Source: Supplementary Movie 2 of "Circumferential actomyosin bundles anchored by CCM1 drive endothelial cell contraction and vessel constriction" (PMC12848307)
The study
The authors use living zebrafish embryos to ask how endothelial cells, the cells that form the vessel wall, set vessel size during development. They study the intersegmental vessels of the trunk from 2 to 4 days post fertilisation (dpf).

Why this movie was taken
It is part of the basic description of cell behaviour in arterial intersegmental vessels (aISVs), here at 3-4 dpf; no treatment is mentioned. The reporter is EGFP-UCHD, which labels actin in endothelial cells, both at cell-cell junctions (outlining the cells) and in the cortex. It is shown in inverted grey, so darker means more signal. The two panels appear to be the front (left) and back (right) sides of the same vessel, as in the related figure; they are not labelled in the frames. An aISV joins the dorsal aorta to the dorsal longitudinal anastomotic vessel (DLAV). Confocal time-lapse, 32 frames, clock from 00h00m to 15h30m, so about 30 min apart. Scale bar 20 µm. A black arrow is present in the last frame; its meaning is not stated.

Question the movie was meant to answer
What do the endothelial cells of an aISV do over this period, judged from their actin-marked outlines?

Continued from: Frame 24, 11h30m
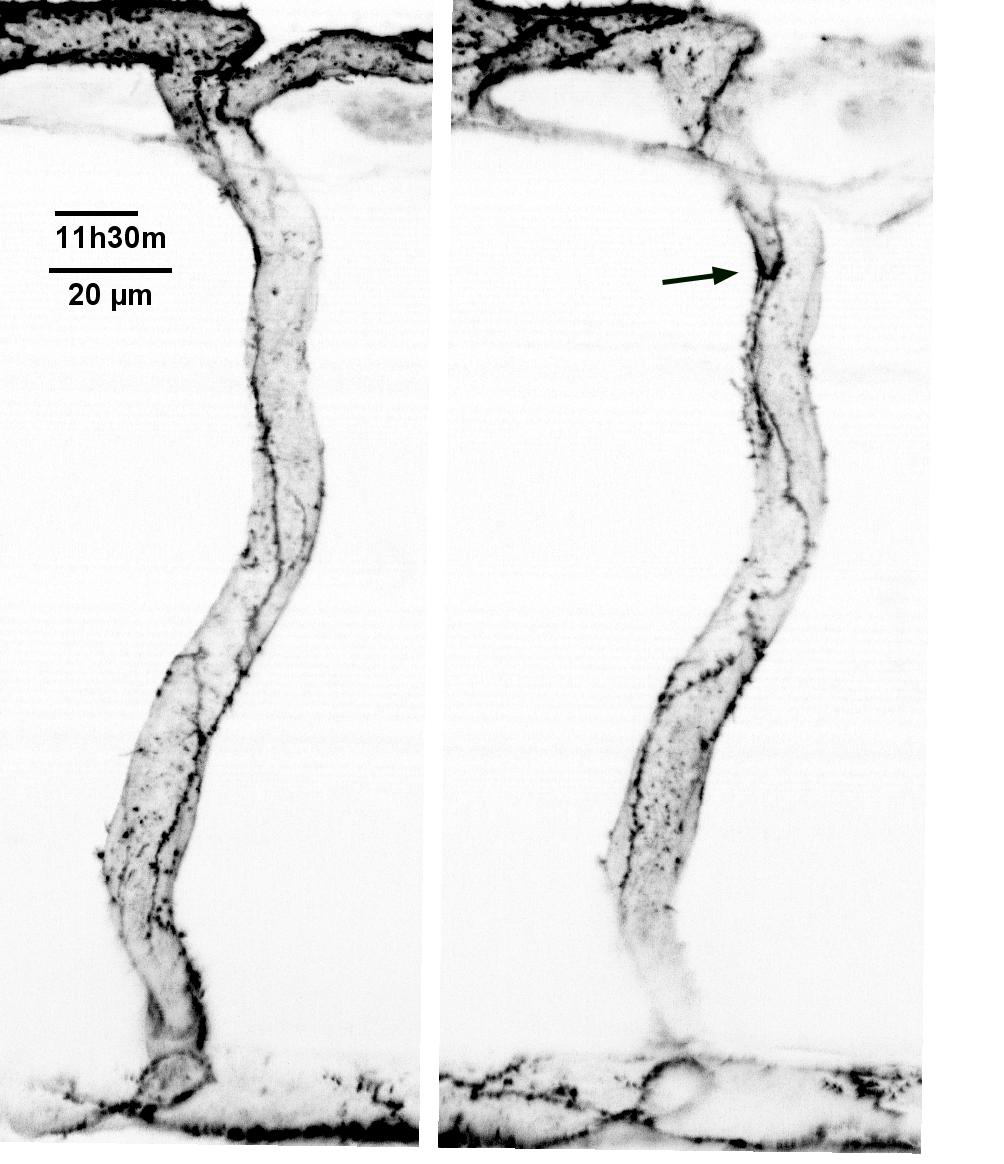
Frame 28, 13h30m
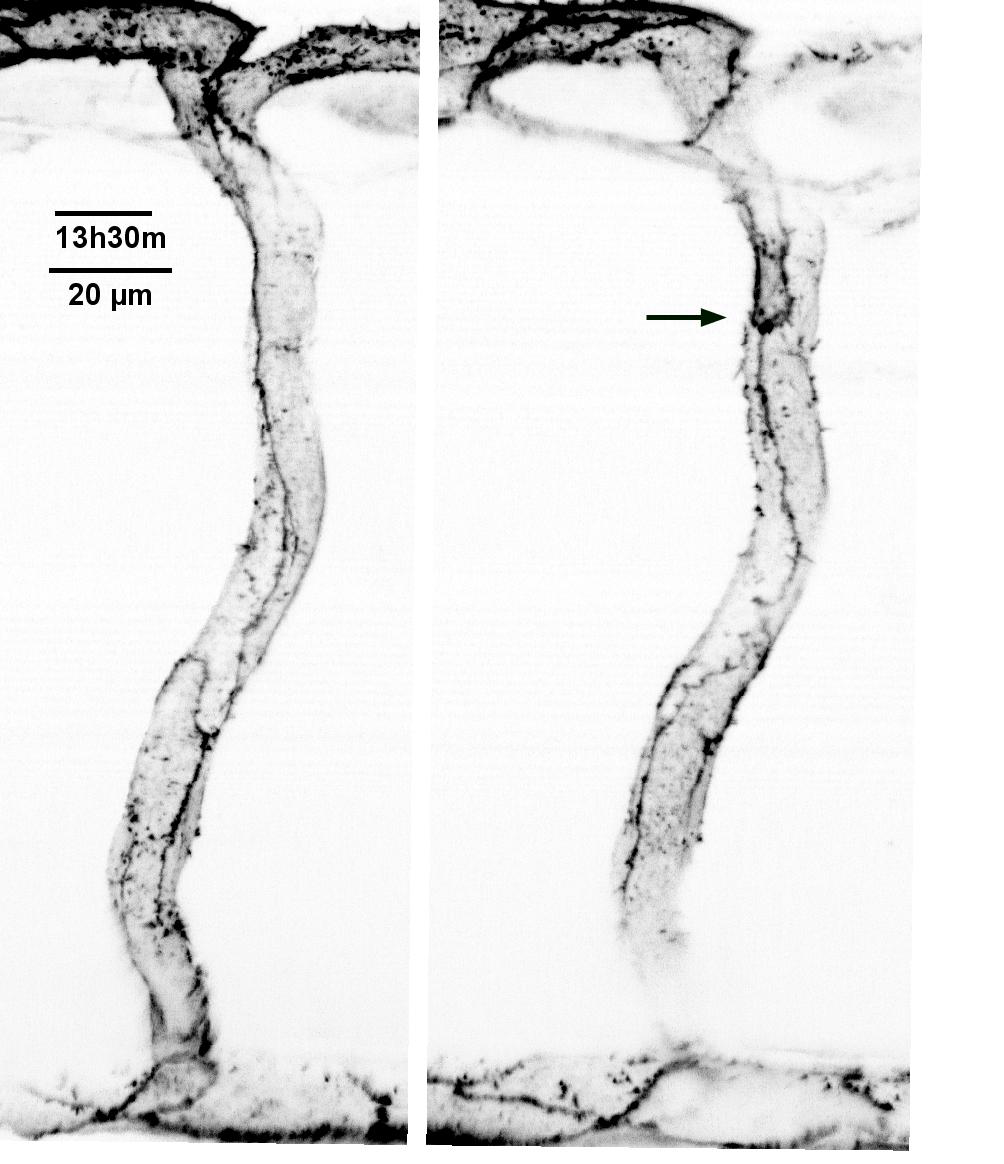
A strongly labelled endothelial cell end continues moving ventrally along the back wall. Its blunt tip advances about 8–9 µm from 11h30m to 13h30m, slightly faster than before, and the actin-rich cup becomes a finger roughly 5 µm wide. From about 12h30m its side borders can be followed faintly up toward the DLAV, although the wall between is pale, which favours an elongating DLAV-side cell over an isolated patch. The two junctions below the tip are separate at 12h00m and then run so close that they mostly look like one line; the strip between them has narrowed, but this does not show that it has gone. The finger probably wedges between two neighbours while contact ahead is dismantled, but pulling from below is not excluded. Endothelial cells migrate upstream in venous intersegmental vessels, whereas one study saw cells in arterial ones polarise against flow without migrating (PMC6294260), so this upstream advance need not mean that whole cells move.

A faint transverse UCHD line crosses the wall near the tip. On the front face it has lain at nearly the same level since about 8h00m, so it is not a border arriving with the finger; circumferential cortical actin is a plausible reading.

The oblique back-face junction loses its step by 12h00m and then stays mostly smooth, while the mid-height border becomes finer but wavy. Calibre holds, and no division is visible, so rearrangement continues without obvious widening or narrowing.

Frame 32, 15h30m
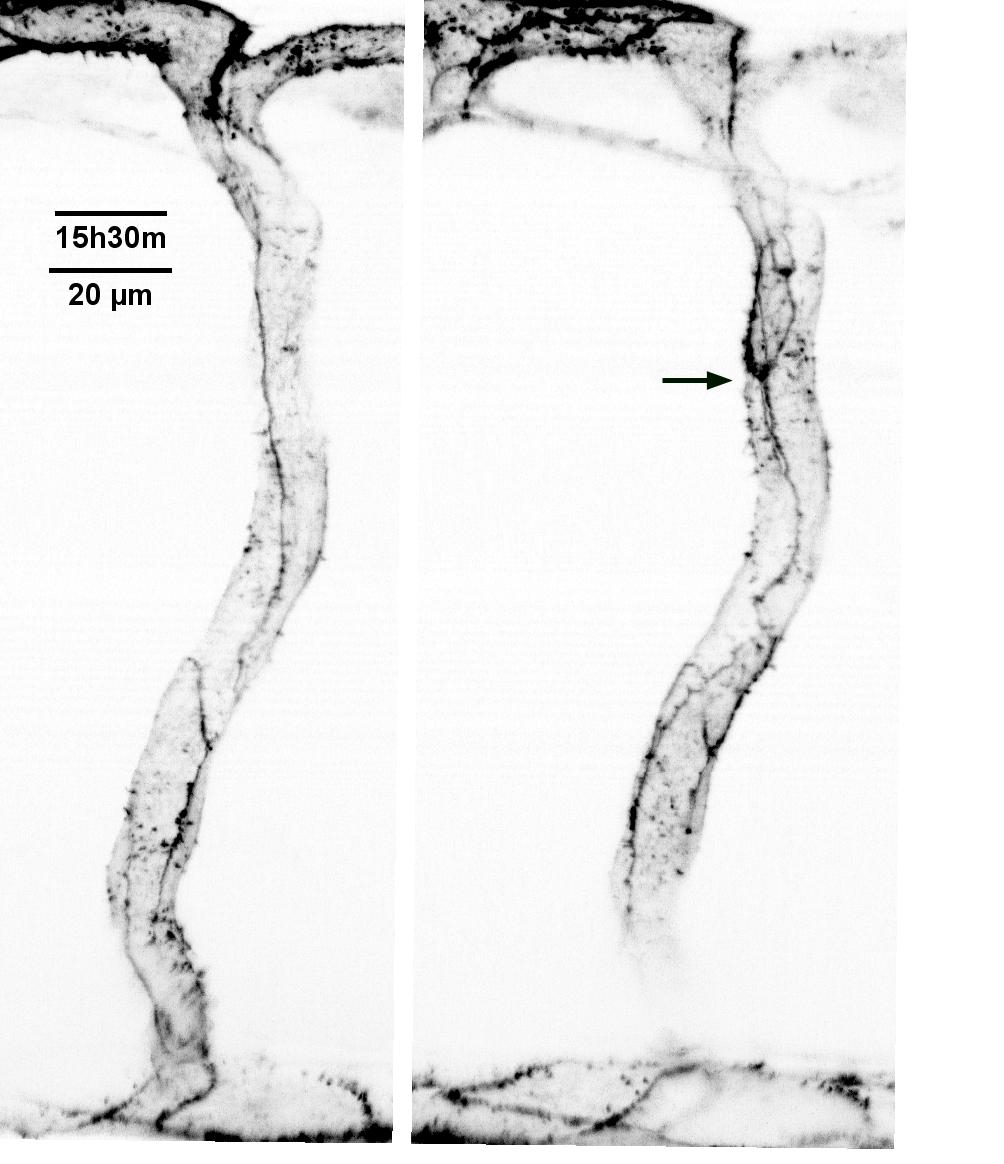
The endothelial finger keeps extending ventrally, upstream, along the wall near the DLAV. On the back face, its tip advances about 8 µm, at much the same pace as before, while its blunt end tapers and its outline lengthens. Its side junctions run faintly toward the DLAV, where a cell border also straightens and reaches into the artery, favouring an elongated DLAV-side cell. From 14h00m a second actin-rich point, where two junctions converge, sits beside the finger; it stays in place while the tip moves on, and ends about 17 µm behind it. Another cell end or a junction vertex probably lies there, so the finger may be bordered by more than one DLAV-side cell. Below the tip, two closely spaced junctions can be resolved at 14h30m and 15h30m, so a narrow neighbour may still be withdrawing ahead.

On the opposite side, the transverse UCHD lines stay at nearly the same level. The front wall below them looks paler late on, but the whole face is dimmer and the vessel curves out of view there, so I cannot read this as one cell replacing another.

At mid-height, the front border sharpens into a point and a small angular compartment appears on the back. The dorsal tube stays about 10–12 µm wide without visible division, so cell extension and junction remodelling have changed how the wall is shared without clearly resizing the tube.

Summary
An arterial intersegmental vessel is a single-layered endothelial tube whose junctions, coupled to actin, must stay sealed while its cells change position. Here the cells continually redistributed wall area, while the tube stayed about 10–13 µm wide, with at most a 1–2 µm fluctuation dorsally. From 0h to 5h30m, lengthwise junctions in the dorsal half swung around the wall and partly reversed, and a ventral cell pushed a lobe dorsally on the back face, then stopped. Several jagged borders later smoothed, probably through junctional actomyosin contraction, though waviness returned at times. On the front face, the mid-height border slid ventrally, its lower end by about 13 µm from 1h30m to 15h30m. From about 8h, the main directed event was near the DLAV: a strongly labelled process from the DLAV side, its tip marked by the authors' arrow, moved ventrally, upstream against the expected flow. It broadened into a cup by 11h30m and a finger by 13h30m, travelling about 25 µm between 8h30m and 15h30m. A DLAV-side cell advancing between neighbours fits best, although a cell retreating below it may contribute. I saw no division.

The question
The cells rearrange and extend within an intact wall. They slide past one another, exchange territory and remodel junctions, and late on a boundary moves persistently from the DLAV end toward the aorta. The movie answers this partly. It clearly shows junction rearrangement (0h, 3h30m and 7h30m) and directed boundary movement (arrowed, 11h30m and 15h30m). Strongly labelled wall behind the tip and side borders leading toward the DLAV favour an advancing cell. They do not exclude retreat ahead of it, because two close junctions remain below the tip. No cell visibly leaves the wall, and without nuclei I cannot count cells or tell extension from migration of the whole cell. Nearly stable calibre in one untreated vessel cannot show how rearrangement sets vessel size.

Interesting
First, back-and-forth swings give way to sustained ventral travel of about 3.5–4 µm per hour near the DLAV. Flow-guided polarity could explain this, but earlier work saw cells in arterial intersegmental vessels polarise against flow without migrating, unlike in venous ones (PMC6294260). I am confident of the movement but not the cause. Mosaic membrane and nuclear or Golgi labels, with flow reduced or stopped, would test it.

Second, jagged, wavy borders repeatedly become straight and then wavy again. This could reflect alternating protrusion and contraction at junctions; junction-based lamellipodia oscillate over about 6 minutes (PMC6119192), far faster than these 30-minute frames can resolve. The shape changes are clear, but tension is only a guess. Laser ablation of straight and wavy segments, with VE-cadherin and myosin reporters imaged every minute, would compare them.

Third, a UCHD ring closes near mid-height by 6h at about 6 µm across, shrinks to about 4 µm, breaks up by 9h30m, re-forms faintly at 10h and is gone by 10h30m. It could enclose a remnant of cell contact or be an actin ring within one cell; I am unsure which. Co-imaging ZO-1 or VE-cadherin with mosaic cell labels would distinguish them.

